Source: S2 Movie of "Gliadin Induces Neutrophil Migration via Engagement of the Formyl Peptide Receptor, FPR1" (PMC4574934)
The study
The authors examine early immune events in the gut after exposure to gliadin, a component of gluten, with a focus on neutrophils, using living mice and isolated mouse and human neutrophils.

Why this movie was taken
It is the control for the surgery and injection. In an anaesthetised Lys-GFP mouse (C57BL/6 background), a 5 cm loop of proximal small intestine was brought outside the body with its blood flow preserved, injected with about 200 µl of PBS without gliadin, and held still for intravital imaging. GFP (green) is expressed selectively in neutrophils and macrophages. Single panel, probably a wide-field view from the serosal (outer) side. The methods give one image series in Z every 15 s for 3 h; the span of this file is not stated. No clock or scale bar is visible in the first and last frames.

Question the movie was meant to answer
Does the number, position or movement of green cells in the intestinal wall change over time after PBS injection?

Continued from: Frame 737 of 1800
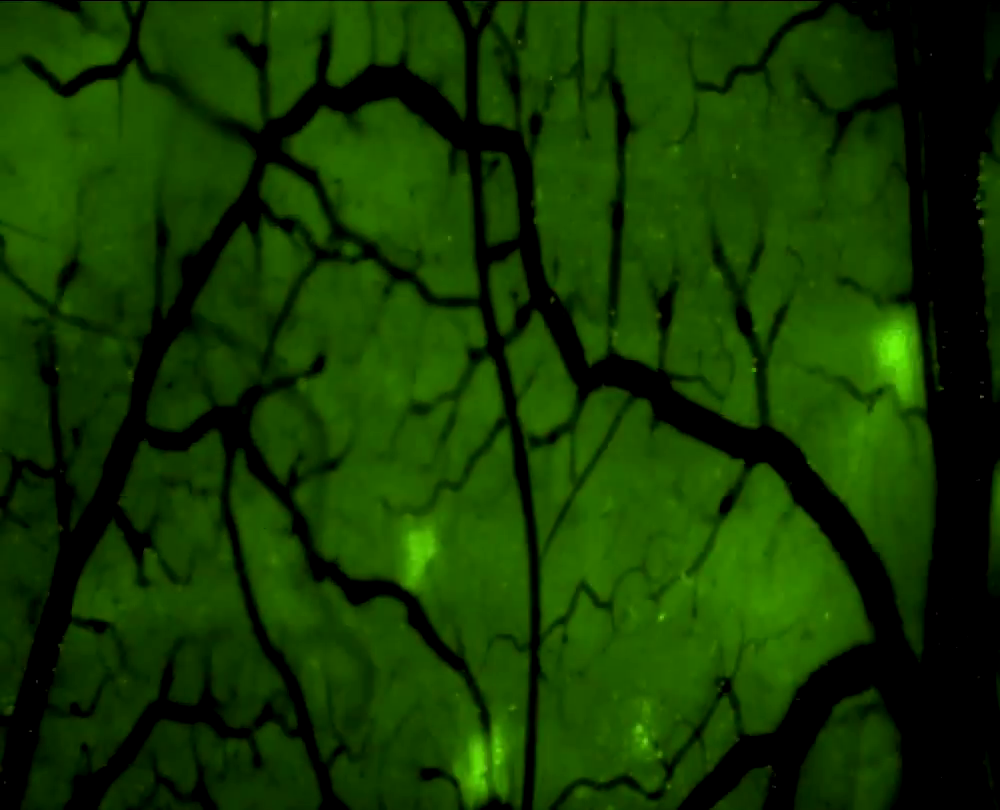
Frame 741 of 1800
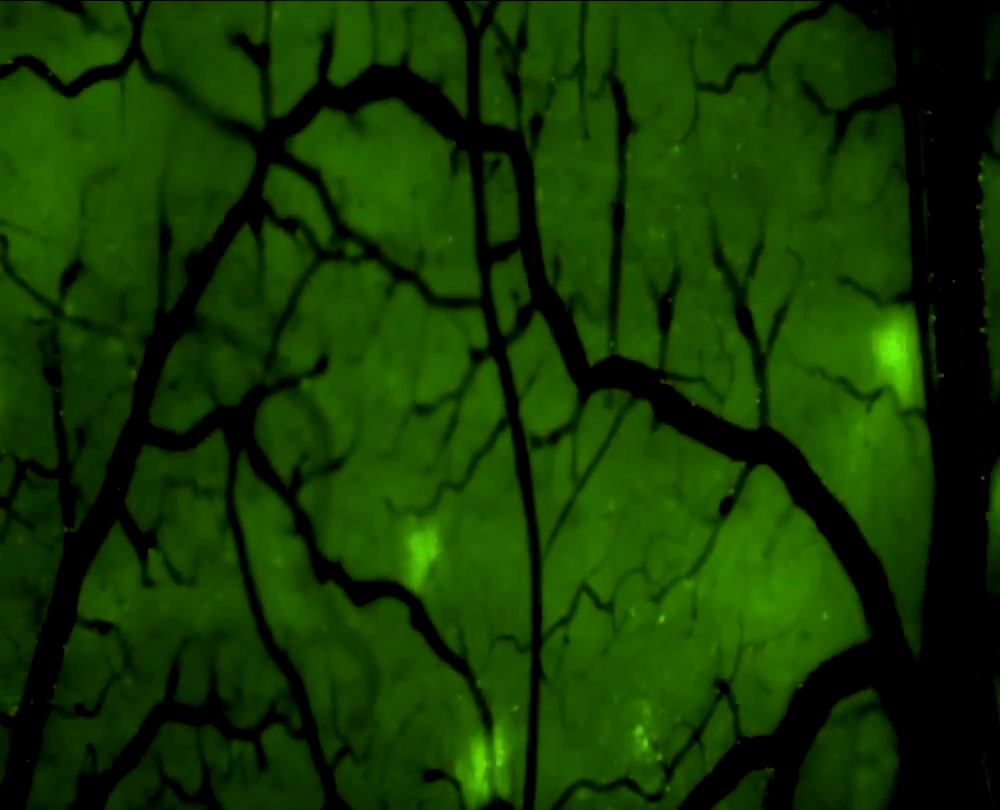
The intestinal wall shortened slightly and unevenly, while its myeloid cells show no convincing recruitment. The far-side vessels moved toward the free edge, the knobbly vessel and the patch above it moved a little less, and the network near the edge hardly moved. With focus nearly constant, a local smooth-muscle contraction, breathing or settling of the loop fits better than magnification.

Red-cell content may be varying in a small vessel. The stretch beyond the bend in the far corner beside the arch now looks dark, more than the shift alone seems to explain; a moving red-cell column with plasma beyond it would do this, though slight focus change could contribute. The rounded dark bulb on the short branch off the large vessel nearer the edge is different: it has the same place and form as in the earliest sharp frames, so it is a lasting widening of that vessel rather than a new plug of red cells.

Many GFP-positive points in the recently sharpened layer, including those by the tortuous vessel and in the lower patch, keep their places without multiplying. One on a fine vessel nearby vanished and was probably a passing cell.

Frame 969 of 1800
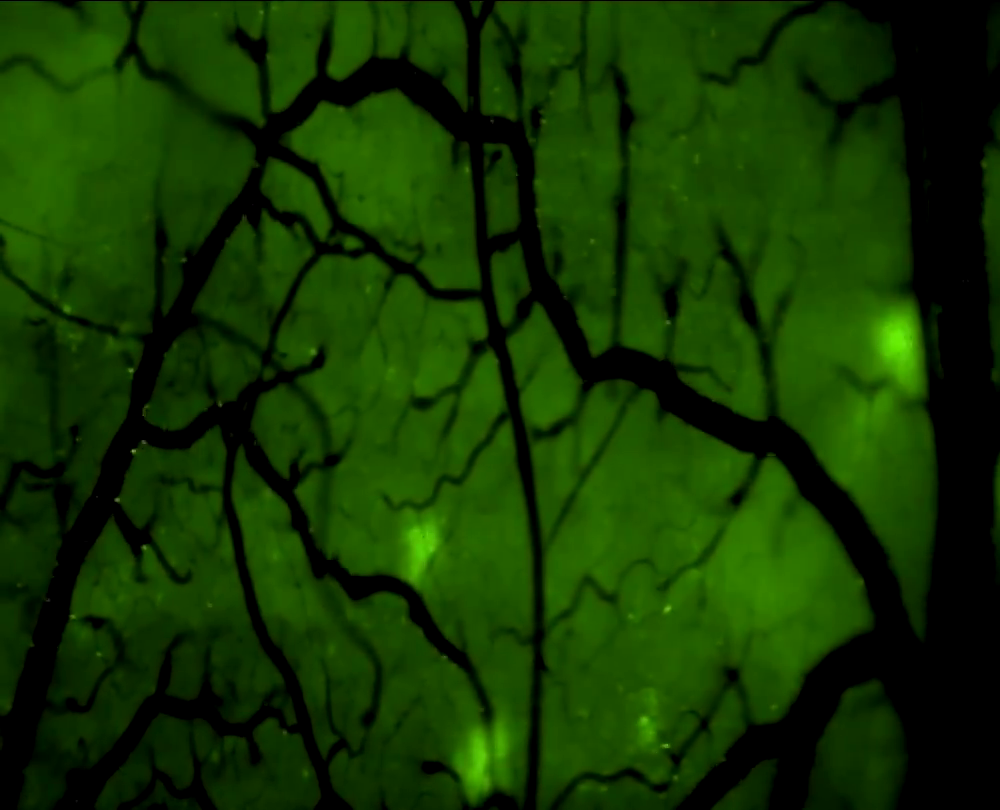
One myeloid cell crawls while the rest of the wall shows no clear recruitment. The GFP-positive point under the central side branch crosses the branch around frames 840–870 and then creeps along its other flank toward the tip, covering a little less than the arching vessel's width in about 150 frames. It moves in small steps and stays sharp enough to follow, so this is migration by one cell, a neutrophil or a motile macrophage, and focus does not explain it.

Leukocytes also roll along the straight vessel beyond the large far-side one, always away from the arch, and a few creep along the large vessel's inner margin. At the edge vessel's inner wall, one point appears near frame 897 and is still there at the end, long enough for temporary firm adhesion, although a cell just outside the wall cannot be excluded.

Focus drifts back gradually. The thin far-side vessel sharpens and its points reappear, supporting held cells, while the compact spot and the lower patch soften in place.

The far-corner vessel's red-cell column draws back toward its junction by about frame 845 and then advances only briefly. Its blunt front moves within a vessel whose pale outline persists, which supports changing red-cell filling over closure.

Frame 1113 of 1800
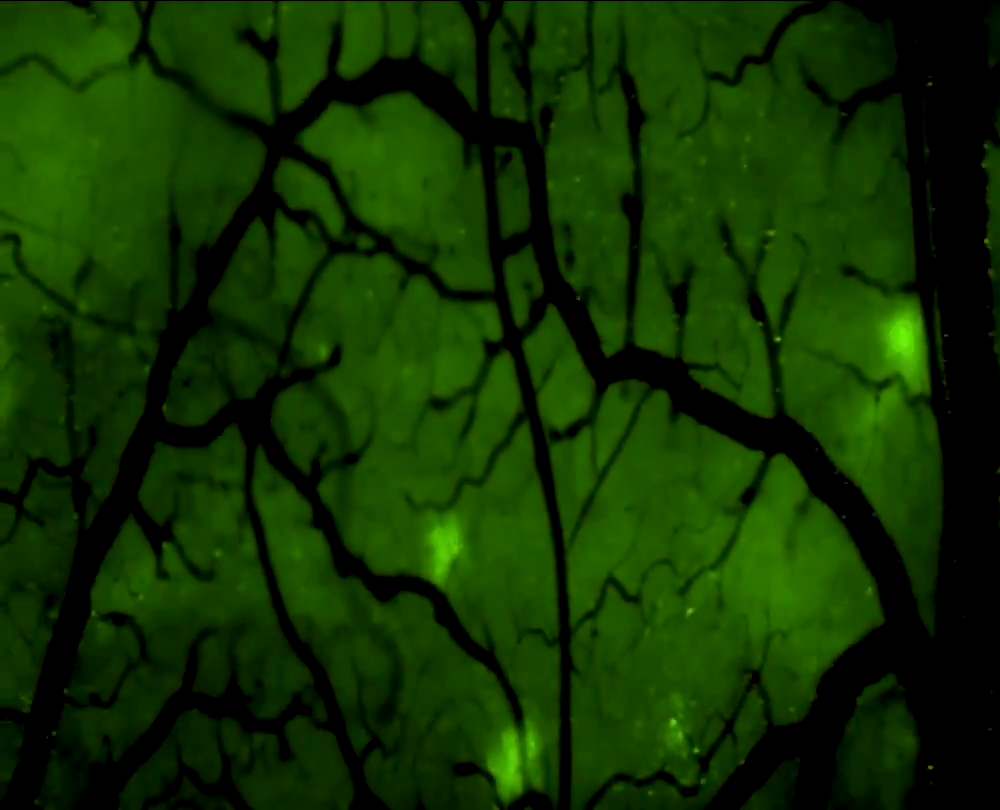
Leukocytes keep moving along the walls of small and large vessels, again without clear accumulation in the tissue. Points roll down the straight vessel beyond the large far-side one, while others creep several times more slowly along the large vessel's inner margin toward the arch. The slow ones are either slow rollers or crawling cells; neutrophils in other venules do both. The point held at the edge vessel's inner wall stays until about frame 1000, then lies slightly farther along.

Focus drifts to the looping vessel, then drops abruptly near frame 1095 to the layer near the free edge. Points beside the thin far-side vessel and the upper knobbly vessel become clear with the loop and fade with it, supporting held cells at that depth. The drop brings back points in the lower patch, by the tortuous vessel and along the forked vessels near the edge; a few arrivals cannot be excluded. The crawling cell by the central side branch only shuffles close to its flank.

The wall jerked repeatedly, most strongly at 979 and 1033, and both times the far-corner vessel filled with red cells along its whole visible length, then emptied again. Movement may squeeze red cells into it. The small contraction at the refocus is probably optical.

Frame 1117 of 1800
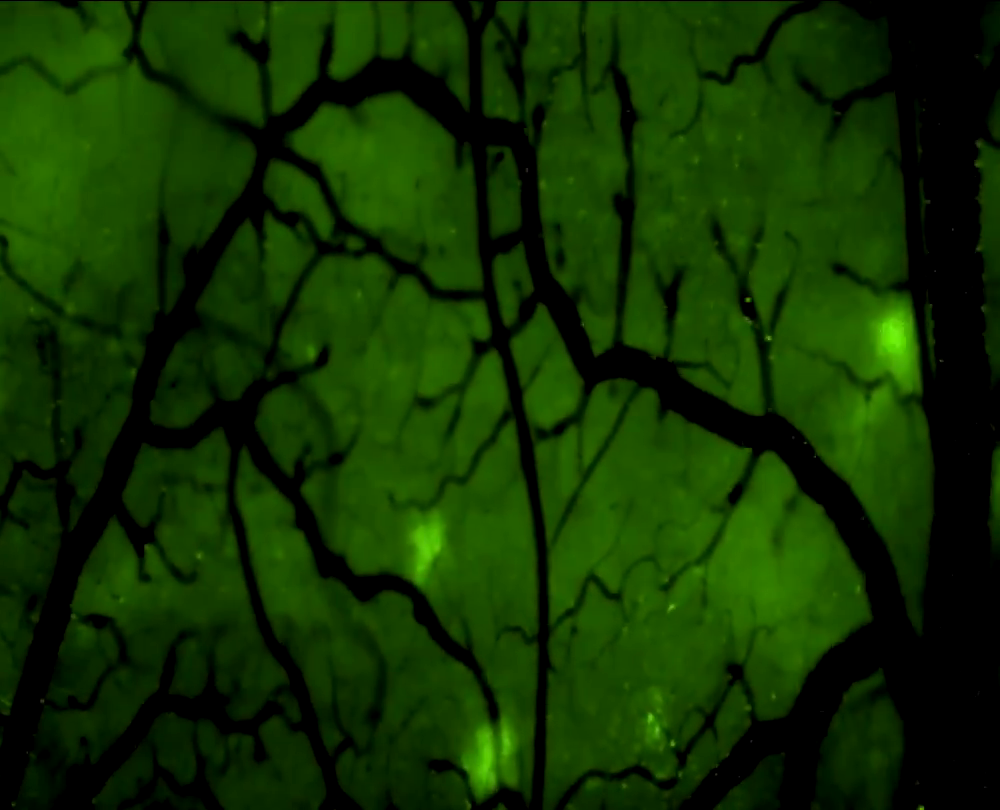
The intestinal wall sheared while its GFP-positive cells stayed with their neighbouring vessels, so there is again no convincing recruitment. The whole wall shifted sideways, and the region of the knobbly vessel, lower patch and lower vascular branch moved clearly further than the arching vessel. Focus hardly changed, so this strengthens the case for real tissue movement rather than a pure refocusing effect, at least here. Uneven smooth-muscle tone, breathing or settling of the loop could each pull the wall this way.

The patch above the knobbly vessel, the compact spot by the tortuous vessel and the point near the central side branch's tip all travelled with their surroundings, as expected of cells held in the wall.

One bright point is newly clear on a limb of the forked fine vessel near the free edge, while another near the fork's tip persists. The new point could be a passing or freshly caught leukocyte, or noise; only persistence would support adhesion.

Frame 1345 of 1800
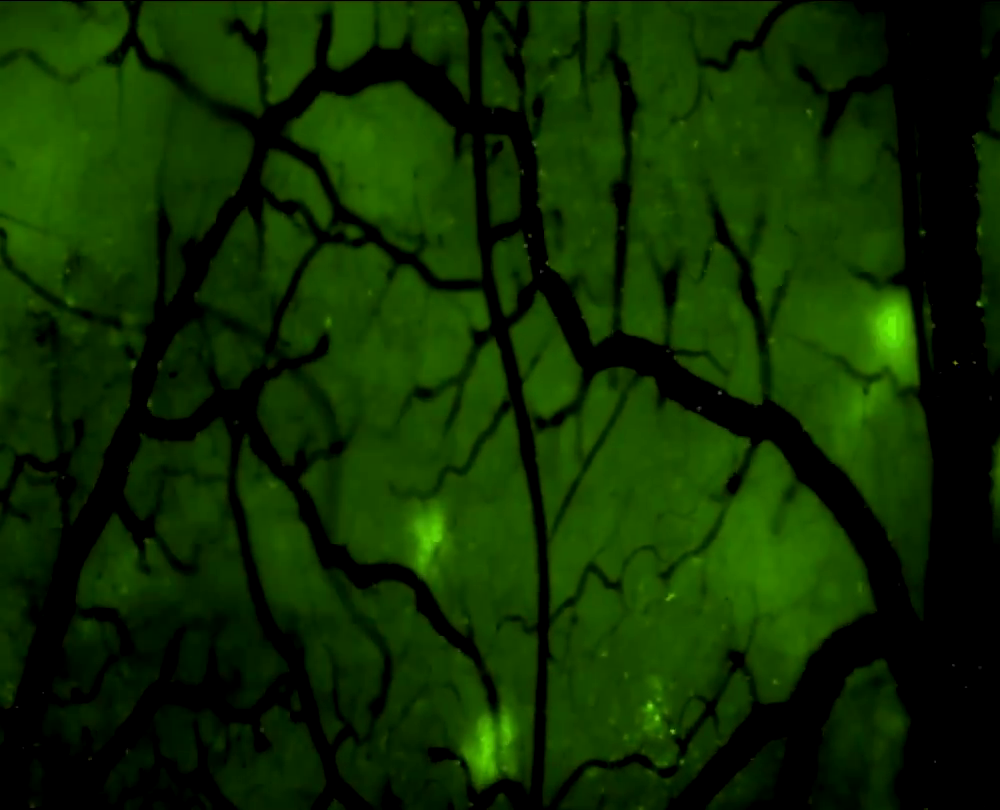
Leukocyte traffic is the clearest activity here, with no dense cuff building up around any vessel. Points roll down the straight vessel near the foot of the arch and down the stem of the forked vessel, always toward the large edge vessel. On the fork a bright point stays through about frame 1138 and others pause later, so adhesion there is real but brief. Along the inner margin of the large far-side vessel, at least eight tracks run toward the arch at about one pixel per frame, some seven times slower than the rollers. Slow rolling carried by near-wall flow fits best; crawling is possible.

The cell on the flank of the central side branch moves around the tip between about frames 1250 and 1320 and ends just beyond it. It can be followed faintly through the turn, so this is the same crawling cell.

The wall sheared repeatedly, most strongly near 1159, 1201 and 1294, and sprang back within a few frames, the knobbly vessel and lower wall moving furthest. During the shear at 1294 the lower patch changed form and then regained its two lobes, probably because tissue layers slid over one another. The compact spot and the lower patch's clustered points persist.

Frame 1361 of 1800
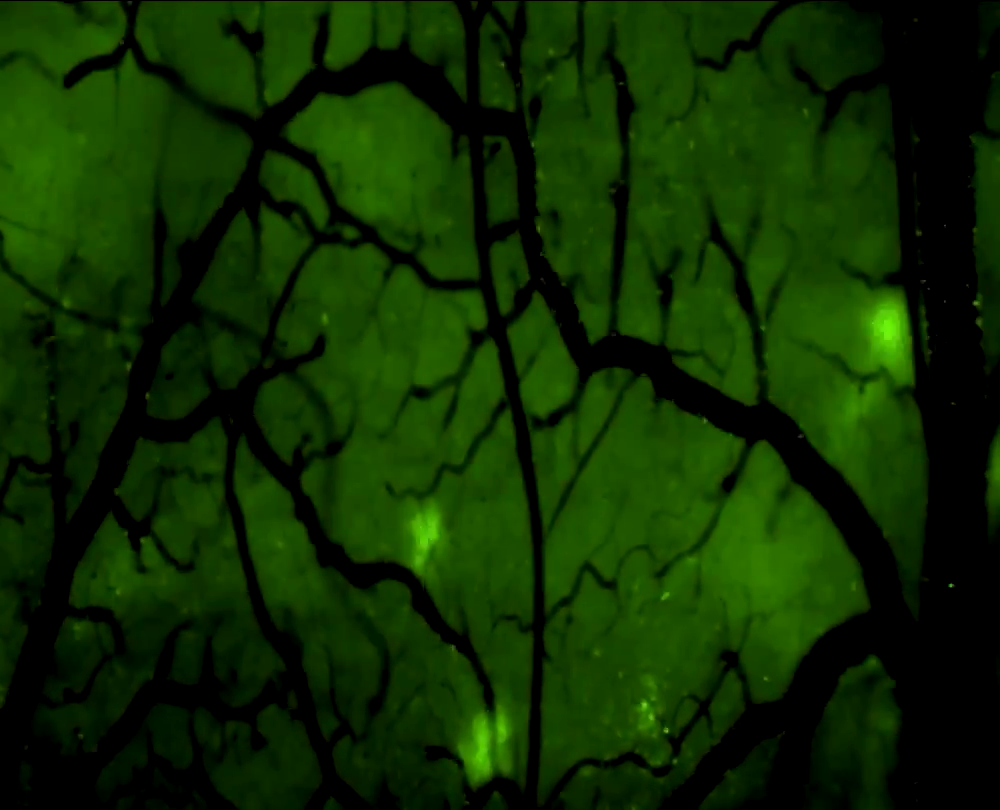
The intestinal wall sheared toward the free edge again and sprang back, and its myeloid cells show no convincing recruitment. The knobbly vessel and lower wall moved further than the arching vessel, and the lower patch briefly lost and regained its two lobes. This repeat fits recurring breathing or brief smooth-muscle contraction, probably sliding layers at different depths over one another.

Red cells filled the whole visible length of the far-corner vessel beside the arch during the excursion, at frame 1351. The column then drew back to the bend, where it kept a dark, blunt end after the wall had returned. Nearby vessels kept similar sharpness, so focus does not explain this. Similar filling accompanied wall movements at 979, 1033 and 1123, which supports movement pushing red cells in, but several equally strong movements brought none, so the state of the vessel must matter too.

The compact spot by the tortuous vessel and the lower patch's clustered points hold their places, and the crawling cell just beyond the central side branch's tip hardly moves in so short a time. Points along the arch's descending limb and the large edge vessel changed position again, so firm adhesion remains unsupported there.

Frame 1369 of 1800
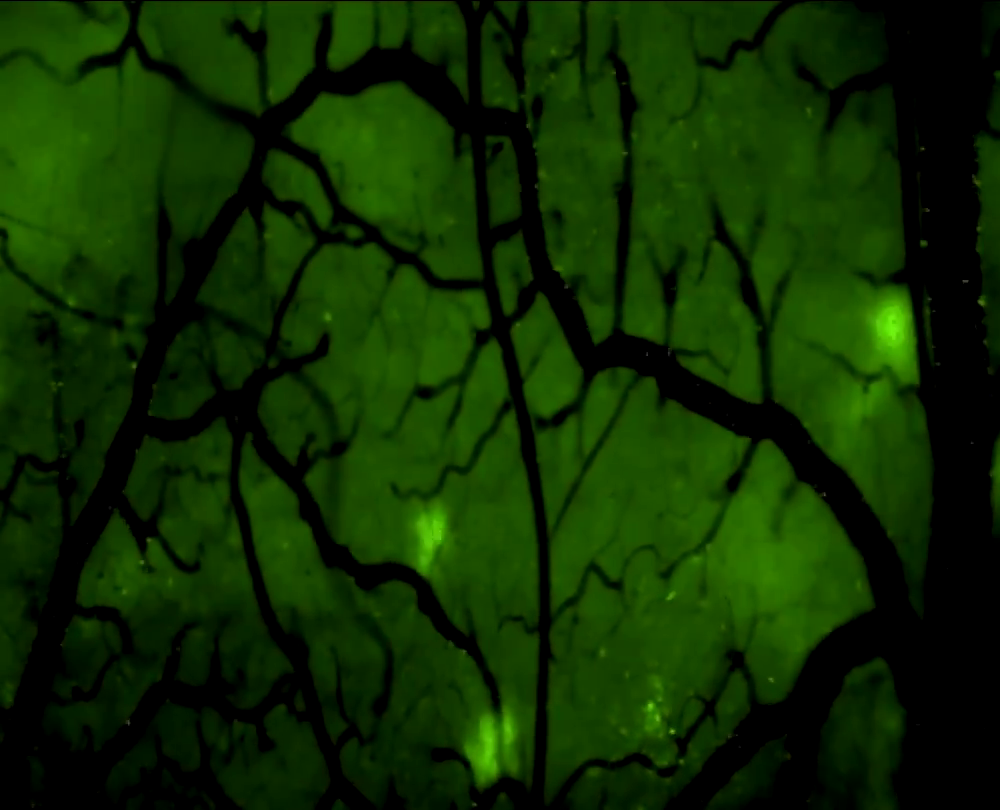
The intestinal wall made another brief, smaller shear and mostly recovered, and its myeloid cells again show no convincing recruitment. The lower wall around the knobbly vessel slid toward the free edge more than the arch did, then most of the way back, fitting the breathing or brief muscle contraction suggested before.

Red cells probably redistributed in the far-corner vessel beside the arch. Its dark, blunt end gave way to a paler segment, and the vessel now runs visibly on into its thin winding continuation. That blunt end was therefore probably the front of a red-cell column within an open vessel, not a vessel ending. Nearby branches stayed about as sharp, so focus alone explains this poorly, though flow itself is not resolved.

The compact spot by the tortuous vessel, the lower patch's points and the point beyond the central side branch's tip moved with their surroundings, as held cells would. The bright point over the large edge vessel disappeared, consistent with a passing leukocyte or noise.

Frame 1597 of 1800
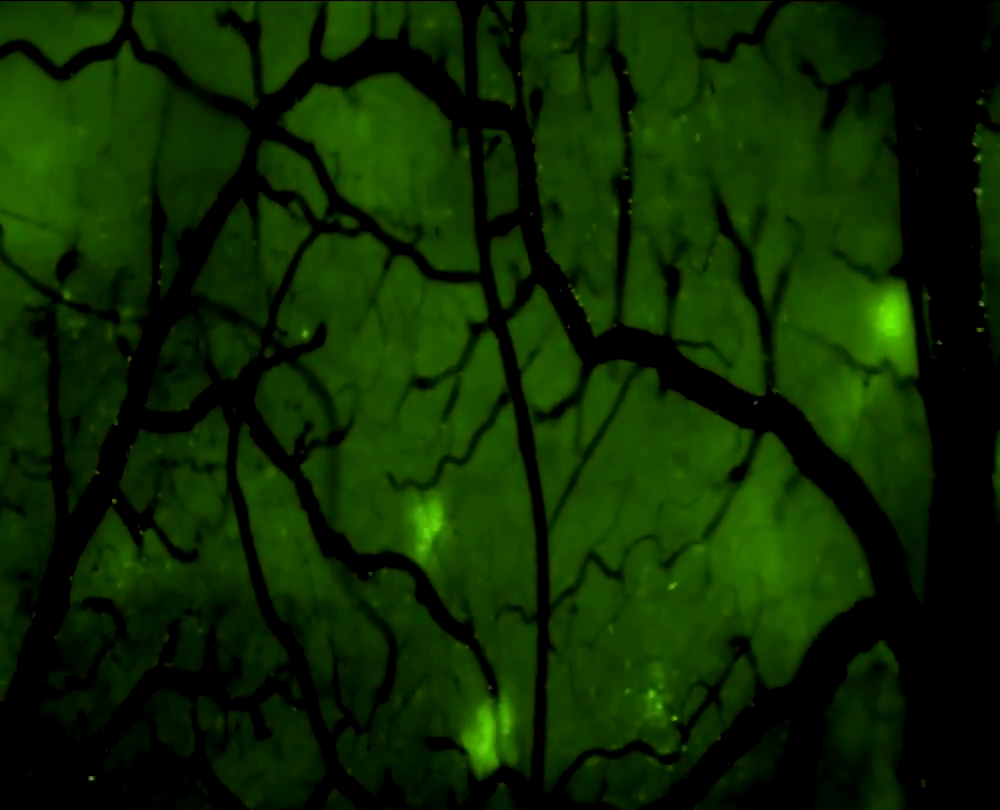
Red cells refilled two far-side vessels together, while leukocytes went on rolling. From about frame 1411 a dark column advanced along the far-corner vessel beside the arch, through its winding continuation by about 1430, and stayed. The straight vessel beyond the large far-side one filled at about 1417, and convoys of GFP-positive points rolled down it at once. The short branch next to it paled only near 1600, well after, and it had paled and refilled before, so it is not a simple exchange between neighbours. A refocus near 1510 came after the refilling and cannot explain it.

At the large far-side vessel's inner margin, two points stopped side by side from about 1378 to 1438. Slow cells there had crept toward the arch; those seen after about 1486 crept away from it. Near-wall flow may have reversed as filling changed, though crawling cells could also turn.

The crawling cell beyond the central side branch's tip swung out and came back along the branch's flank, about the arching vessel's width in 190 frames. That is one motile cell, probably a neutrophil or motile macrophage.

The compact spot and lower patch stay put. A loose group beside the large vessel's lower branch became clearer; unmasking or accumulation could explain it.

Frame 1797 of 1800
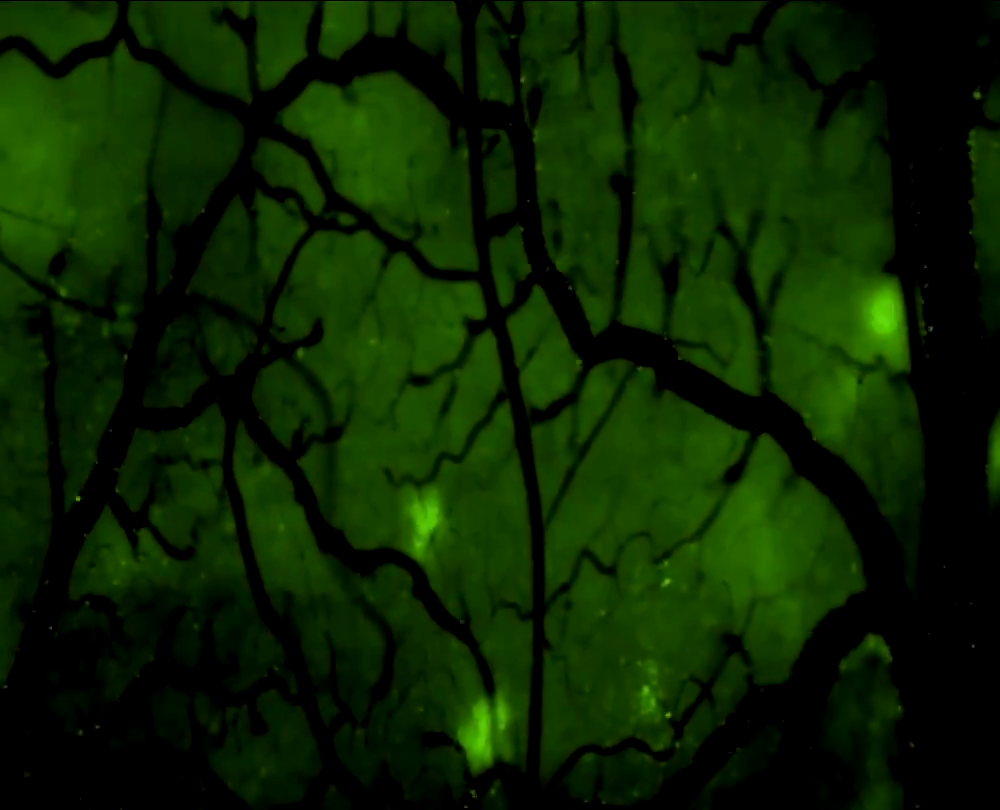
One myeloid cell is still crawling near the end of the movie, while the wall as a whole shows no clear recruitment. The GFP-positive point on the flank of the central side branch crosses the branch slowly between about frames 1660 and 1780, lying over a gap in the dark blood column as it does so, and ends on the opposite flank. It fades while crossing, partly because focus shifts near 1684, but never leaves. A neutrophil or motile macrophage patrolling beside or along the branch would behave this way.

Leukocytes keep rolling down the straight vessel near the foot of the arch and the one beyond the large far-side vessel, both still filled with red cells. Along the inner margin of the large vessel, slow cells now move away from the arch. The row of points along the straight vessel beneath the arch has gone, as passing cells would.

The compact spot by the tortuous vessel and the lower patch's clustered points remain in place, and the loose group near the large vessel's lower branch persists but does not grow, so unmasking still explains it as well as accumulation.

The tissue near the free edge drifted inward while the arch hardly moved, amid further brief reversible jerks.

